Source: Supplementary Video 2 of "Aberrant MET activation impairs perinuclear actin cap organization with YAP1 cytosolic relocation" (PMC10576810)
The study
The authors ask how the receptor tyrosine kinase MET affects actin filaments around the nucleus, nuclear shape and cell movement. They use LoVo, a human colorectal cancer line whose own MET receptor is uncleaved and constantly active without ligand (called MET+), and compare it with MET knock-out cells and other lines.

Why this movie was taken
Actin had been examined in fixed, phalloidin-stained cells, and the authors wanted to look at it in living cells, without fixation. The cells are MET+ LoVo cells stably expressing mCherry-LifeAct, a peptide that labels actin filaments (red), merged with brightfield (grey) to identify cell compartments. Single panel; confocal, 60x oil objective, on poly-L-lysine-coated glass. The supplement gives 16 h in total with an image every 20 min; the methods say every 10 min, and the file has about 143 distinct frames, so the exact interval is unsure. No clock or scale bar is visible in the first and last frames.

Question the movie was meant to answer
Where is labelled actin found in living MET+ cells, and how does its distribution behave over time?

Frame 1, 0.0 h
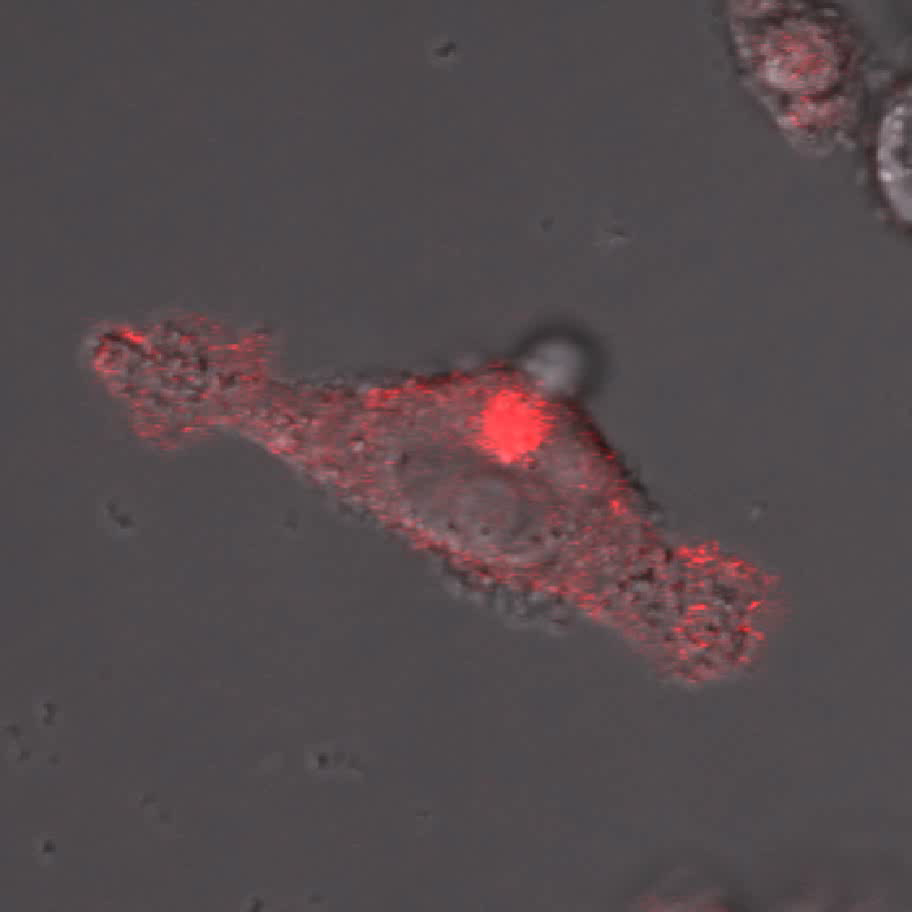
This LoVo carcinoma cell balances two actin systems: a cortical network that pushes out protrusions and grips the substrate, and filaments around the nucleus that, in other cells, pass force to the nuclear envelope and help shape and position the nucleus. Its uncleaved MET signals without ligand; active MET typically drives Rac, PI3K and ERK pathways that remodel actin, so the movie asks where that actin sits in a living cell and whether the pattern lasts.

The cell is spread and elongated, with a broad protrusion at each end and neither clearly leading. LifeAct is enriched in short patches at both ends and along the cortex, as expected for filaments at adhesive, ruffling edges. The oval nucleus, with a large nucleolus, is mostly dim, and no continuous actin ring or long stress fibres are resolved around it. Instead, the strongest signal is one compact mass beside the nucleus, between it and the nearest cell edge. It could be a dense filament pool, perhaps around the centrosome and Golgi, but mCherry-LifeAct aggregated or held in lysosomes could look the same, and the signal is near saturation. A rounded, unlabelled body beside it may be a bleb or attached debris. A neighbouring cell lacks such a mass, so cells differ.

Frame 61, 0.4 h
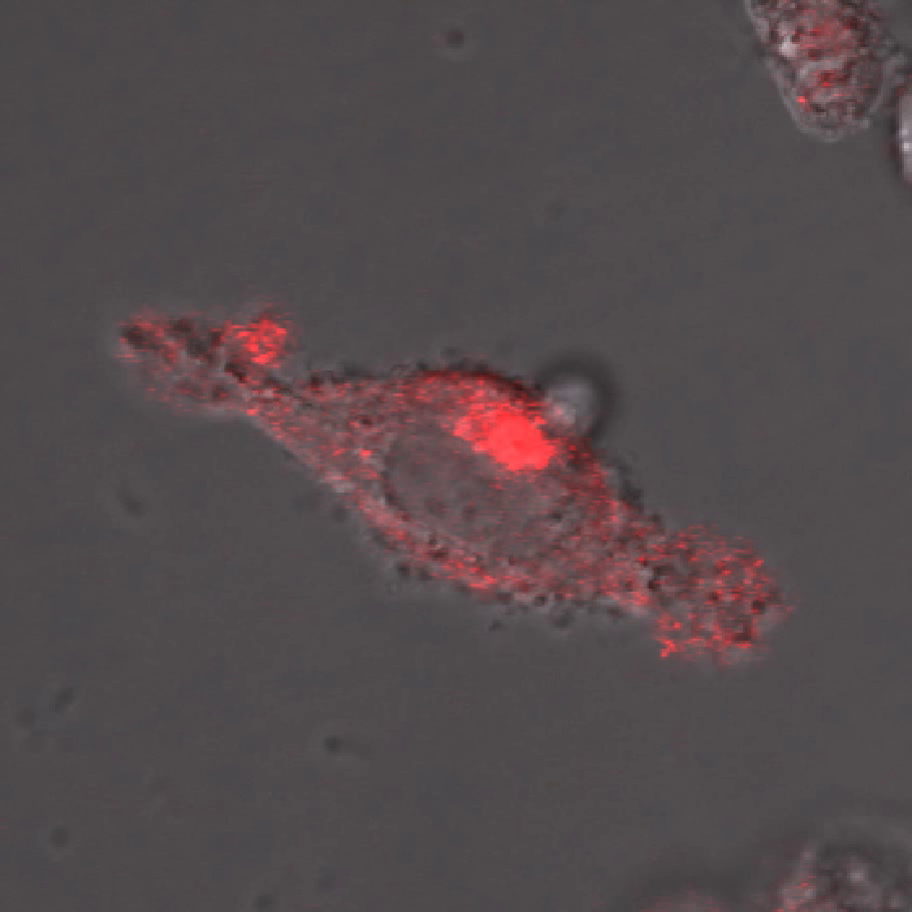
The cell is remodelling its cortex while staying anchored at both ends. Its angular upper margin has pulled in and rounded, and the body bulges slightly on the opposite side, as expected if cortical tension has redistributed. At one end the protrusion has narrowed and drawn back a little, while LifeAct has concentrated in a small knob on its flank. This is probably a ruffle or retracting lobe packed with filaments. The other end keeps its patches, so neither end yet leads.

The perinuclear mass has changed from compact to elongated, with a granular fringe, and now lies along the nuclear edge. Such deformability makes a single rigid aggregate less likely, but a filament pool or a cluster of labelled vesicles would both fit. The nucleus looks larger and its nucleolus is lost, but focus also shifted, so this need not be real nuclear reshaping. The attached round body persists, which argues against an ordinary bleb, since those usually retract within minutes. All these changes appear in one step, so their order is unknown.

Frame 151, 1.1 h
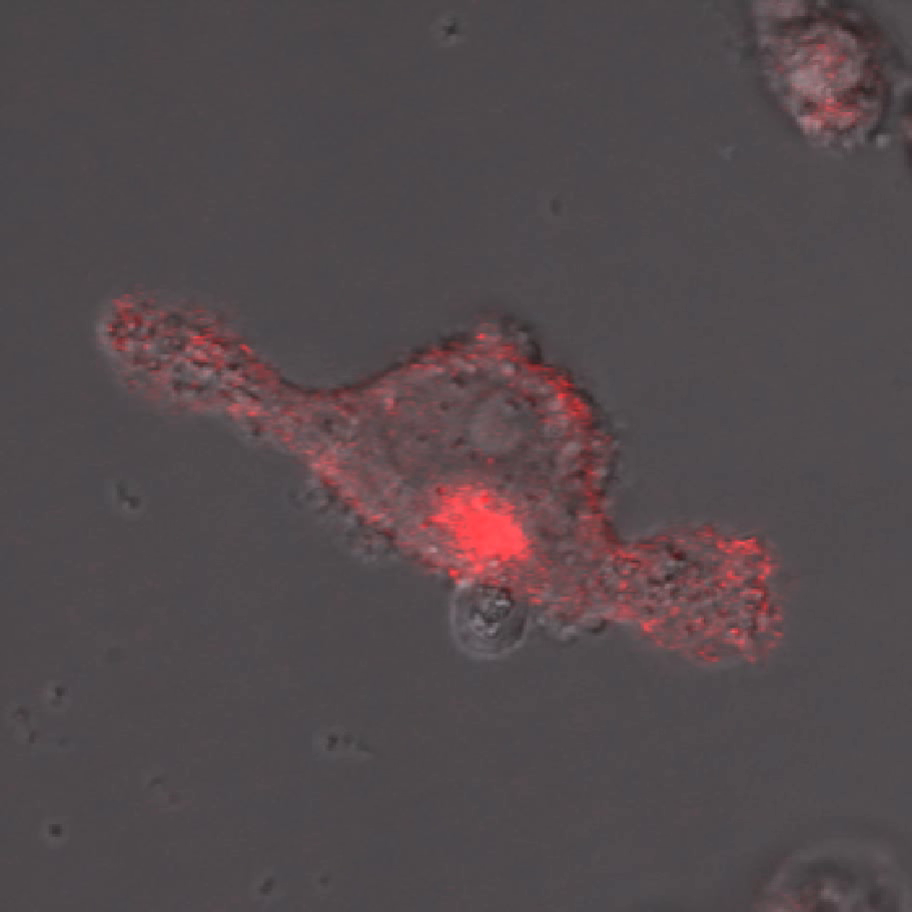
The cell body has reorganised between two anchored ends. The perinuclear LifeAct mass switched from one long side of the nucleus to the other, and the nucleus now lies against the opposite cortex. The attached round body changed sides with the mass, then both stayed put. That joint move suggests the cell body rolled about its long axis, or that cortical flow carried a surface-linked complex around it. Diffusion of a free aggregate would not explain it. The crossing fell between successive views, so its path is unknown.

LifeAct now lines the cortex bulging over the nucleus, while the margins beside it curve inward into necks. This fits contractile tension between adhesions, though myosin is not shown. The LifeAct-rich knob has merged into its protrusion, which widened and then narrowed, so it was a transient lobe.

The nucleolus is visible again, so its earlier loss was probably focus. There is still no continuous perinuclear ring, and the mass remains filaments or labelled vesicles.

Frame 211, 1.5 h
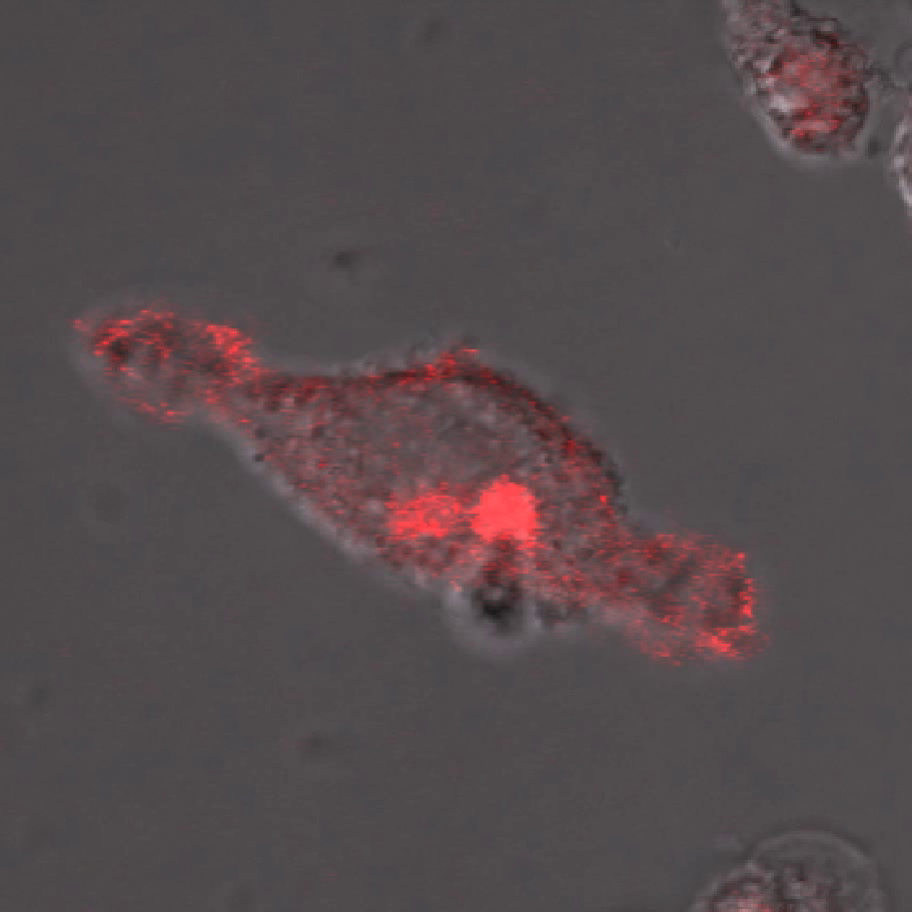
The cell has drawn its cytoplasm back into a smoother spindle while keeping both end adhesions. The deep neck on the upper side has filled in, so the cell body now reaches almost to a short, rounded terminal pad. Probably the body spread or flowed into the arm as cortical tension eased there. LifeAct is now concentrated along the rims of both pads, consistent with ruffling edges, and weaker along the cortex over the nucleus. Neither end leads.

The perinuclear mass now appears as two parts beside the same side of the nucleus: a compact, near-saturated lobe and a dimmer, granular cluster. The compact lobe stays next to the attached round body, supporting a link between them. The mass may have split, but focus shifted, so this could be another section through a lobed structure. The granular part fits clustered vesicles, though fragmented filaments remain possible. The nucleolus is again indistinct, probably from focus, and no perinuclear ring is resolved.

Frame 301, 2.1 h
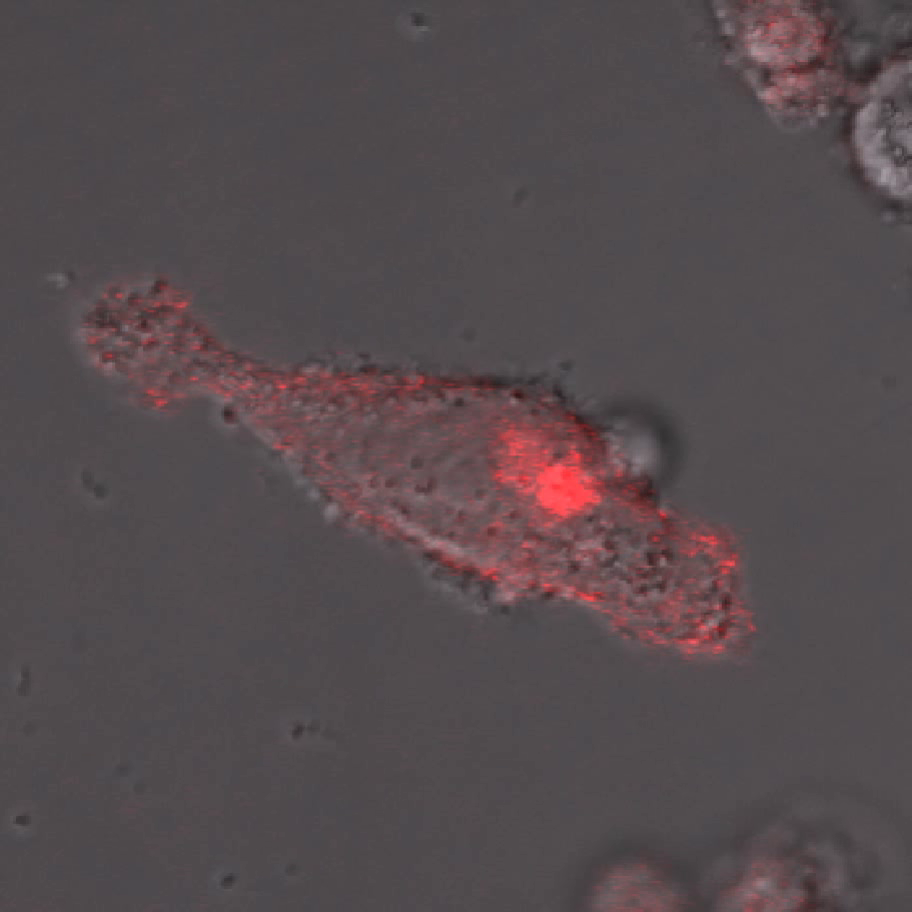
The cell body has apparently rolled again between its two anchored ends. The two-part LifeAct mass and the attached round body crossed together to the opposite long side, where they lay until 0.4 h, before the earlier switch, while the nucleus settled toward the other cortex. A second coupled move strengthens the case for a link between mass and round body. It favours whole-body rolling or cortical flow over local transport, but the crossing fell between views, so a backward roll and a continued turn cannot be told apart.

The cell then spread: granular cytoplasm filled the neck toward one pad, while the opposite arm stayed a thin stalk. Cortical tension probably eased on the filled side. That gives the cell its first clear asymmetry, though neither end has advanced much. LifeAct still marks the pad rims and cortex.

The mass kept a compact lobe and a granular cluster through another focus change, so two parts are probably real. Its dimming may be focal, and no perinuclear ring is resolved.

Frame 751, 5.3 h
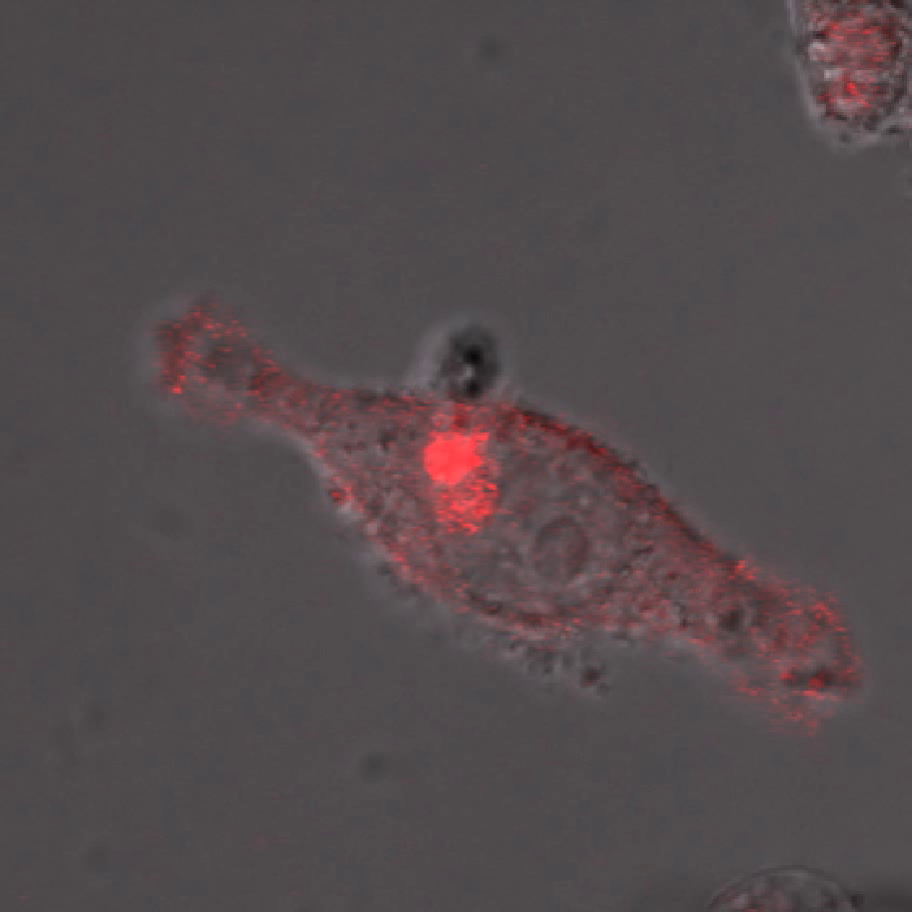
The cell keeps turning its interior between two fixed ends without migrating. It is still about as long as at 2.1 h, and it has hardly moved relative to its neighbour. The LifeAct mass and attached round body made two more joint crossings. They reached the opposite long side by 3.2 h, stayed there until at least 4.5 h, and were back by 4.8 h, so the turn is fast between long pauses. Around that last turn the nucleolus moved the other way, from the upper third of the cell's width to about the middle. The nucleus therefore probably turned too, which favours rolling of the whole body over cortical flow alone.

The asymmetry at 2.1 h was transient: the body withdrew toward the opposite arm, leaving a long stalk, then spread again into a spindle. Contractile forces probably shift between the ends without either adhesion yielding.

The mass also passed the nucleolus along the long axis, from its lower-pad side at 2.1 h to its upper-pad side by 5.0 h. Rolling about the long axis cannot do that alone, so the nucleus probably also tips end over end, or the mass slides around it. The mass yet kept its compact lobe and granular part, which argues against random vesicle scatter but does not prove filaments. No perinuclear ring is resolved.

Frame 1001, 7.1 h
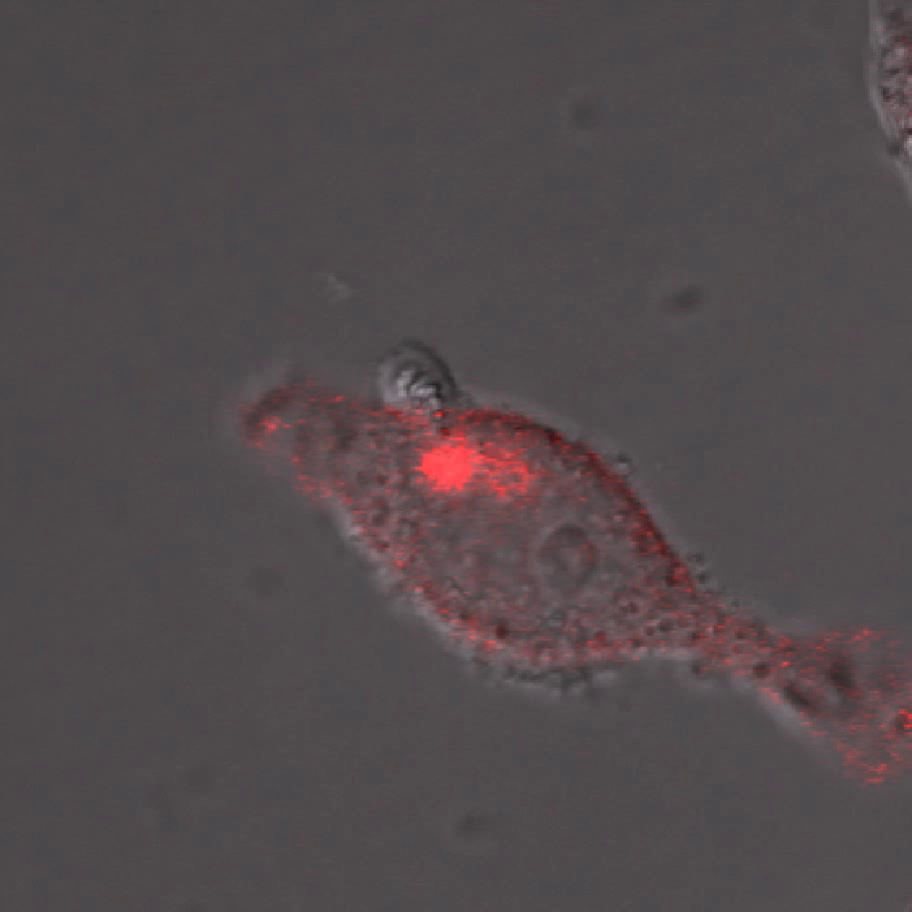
The cell is shifting its body toward one adhesion while its interior keeps turning. Allowing for field drift, the upper pad has barely moved, but nucleolus and LifeAct mass have both approached it. Cytoplasm now fills that arm, while the opposite arm has thinned into a stalk leading to a broad, still-spread pad. Contractile forces probably favour the filled side for now, but this asymmetry has reversed before, and without an advancing edge it is not yet migration.

The mass and round body crossed together to the opposite long side by 5.9 h, stayed there at 6.2 h and were back by 6.5 h, a shorter stay than before. This time the nucleolus stayed near mid-width throughout, so the crossing does not itself show the nucleus turning. The nucleolus may lie close to the roll axis, or the mass and the surface may have swung around the nucleus.

The compact lobe stays beside the round body, while the granular cluster has pivoted from pointing across the cell to lying alongside the lobe under the cortex. The two parts are thus loosely coupled, which fits vesicles tethered near a dense core, or flexible filaments.

LifeAct still lines the cortex, but both cortex and mass are dimmer than at the start, and the brightest core covers roughly half its early area. No perinuclear ring is resolved.

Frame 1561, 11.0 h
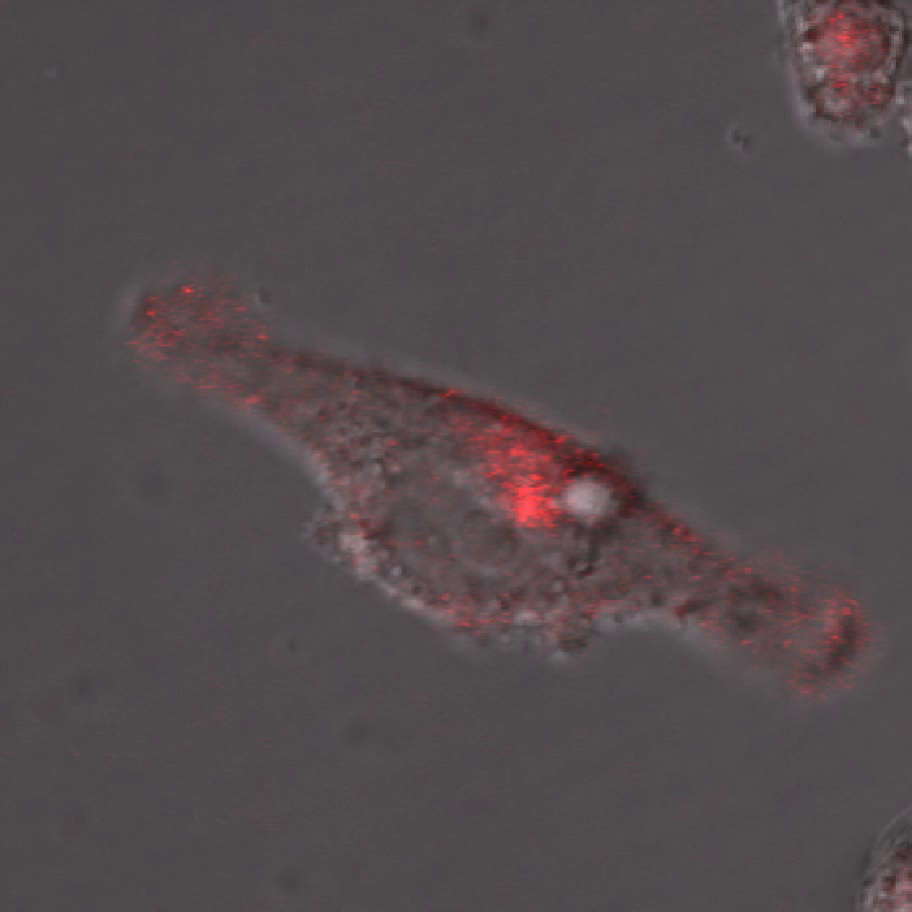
The cell turned its interior four times between two adhesions, and some crossings are now caught in transit. At 7.8 h the LifeAct mass was already at mid-width while the round body darkened the upper margin; both lay lower at 8.2 to 8.5 h and were back by 8.9 h, when the body overlay the cell. The next descent repeats this: mass at mid-cell by 9.7 h with the body on the upper margin, both lower by 10.0 h, and both back between 10.8 and 11.0 h. The body passing across the cell outline fits carriage around its surface, with the mass leading on the way down.

From about 9.2 h the mass also slid steadily along the long axis, from the upper-pad side of the nucleolus to level with it or just past it. This reverses its earlier passage. Simple rolling cannot explain that; the nucleus probably tips as well, or the mass slides around it.

The 7.1 h asymmetry was transient: the body rounded between two stalks by 10.3 h, then re-elongated, and cytoplasm now fills the lower arm. After field drift, the upper pad has advanced only slightly.

The compact lobe and granular part persist without a resolved perinuclear ring, but LifeAct is still fading in mass and cortex alike. A neighbour shows dimmer, granular central LifeAct without a compact mass, and it has kept its brightness.

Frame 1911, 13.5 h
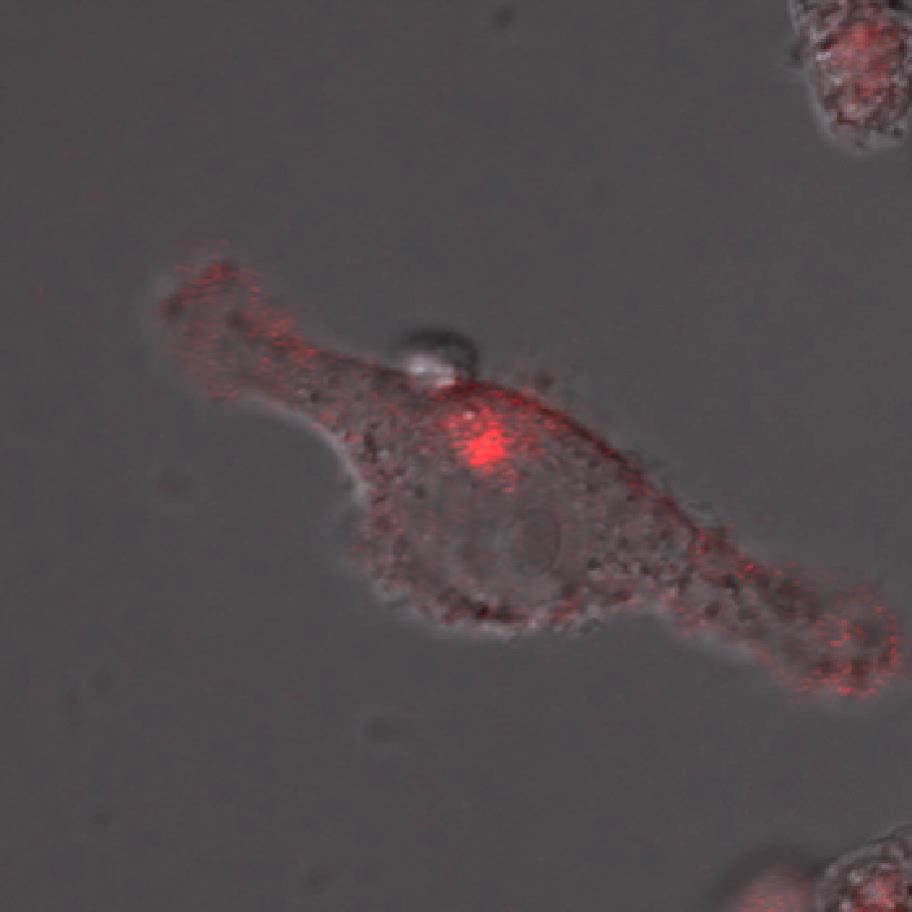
The cell keeps turning its interior between the same two anchored ends, but the LifeAct mass and the round body now prove only loosely coupled. By 12.3 h the compact lobe had reached mid-width and its granular part the lower half, while the body still sat on the upper margin. By 12.7 h both were on the lower side. In the return, the mass was already in the upper half at about 13.2 h while the body was still crossing the cell beside the nucleolus, and by 13.5 h both were on the upper side. The mass leads in both directions. The body has also changed from the lower-pad side of the mass to the upper-pad side. It was seen outside the outline, then over the cell, so it is probably a particle on the outer surface, dragged by cortex that lags the interior.

The nucleolus moved opposite to the mass both times, supporting rotation of nucleus and surrounding cytoplasm together. The mass also passed the nucleolus along the long axis again, from its lower-pad side at 12.1 h to its upper-pad side by 13.5 h, so the turning is not about the long axis alone. The granular part now surrounds the compact lobe more closely, though the section through it may differ.

The body thinned, then rounded between two arms, but allowing for drift neither pad clearly advanced. Fading cortical LifeAct persists, without a resolved perinuclear ring.

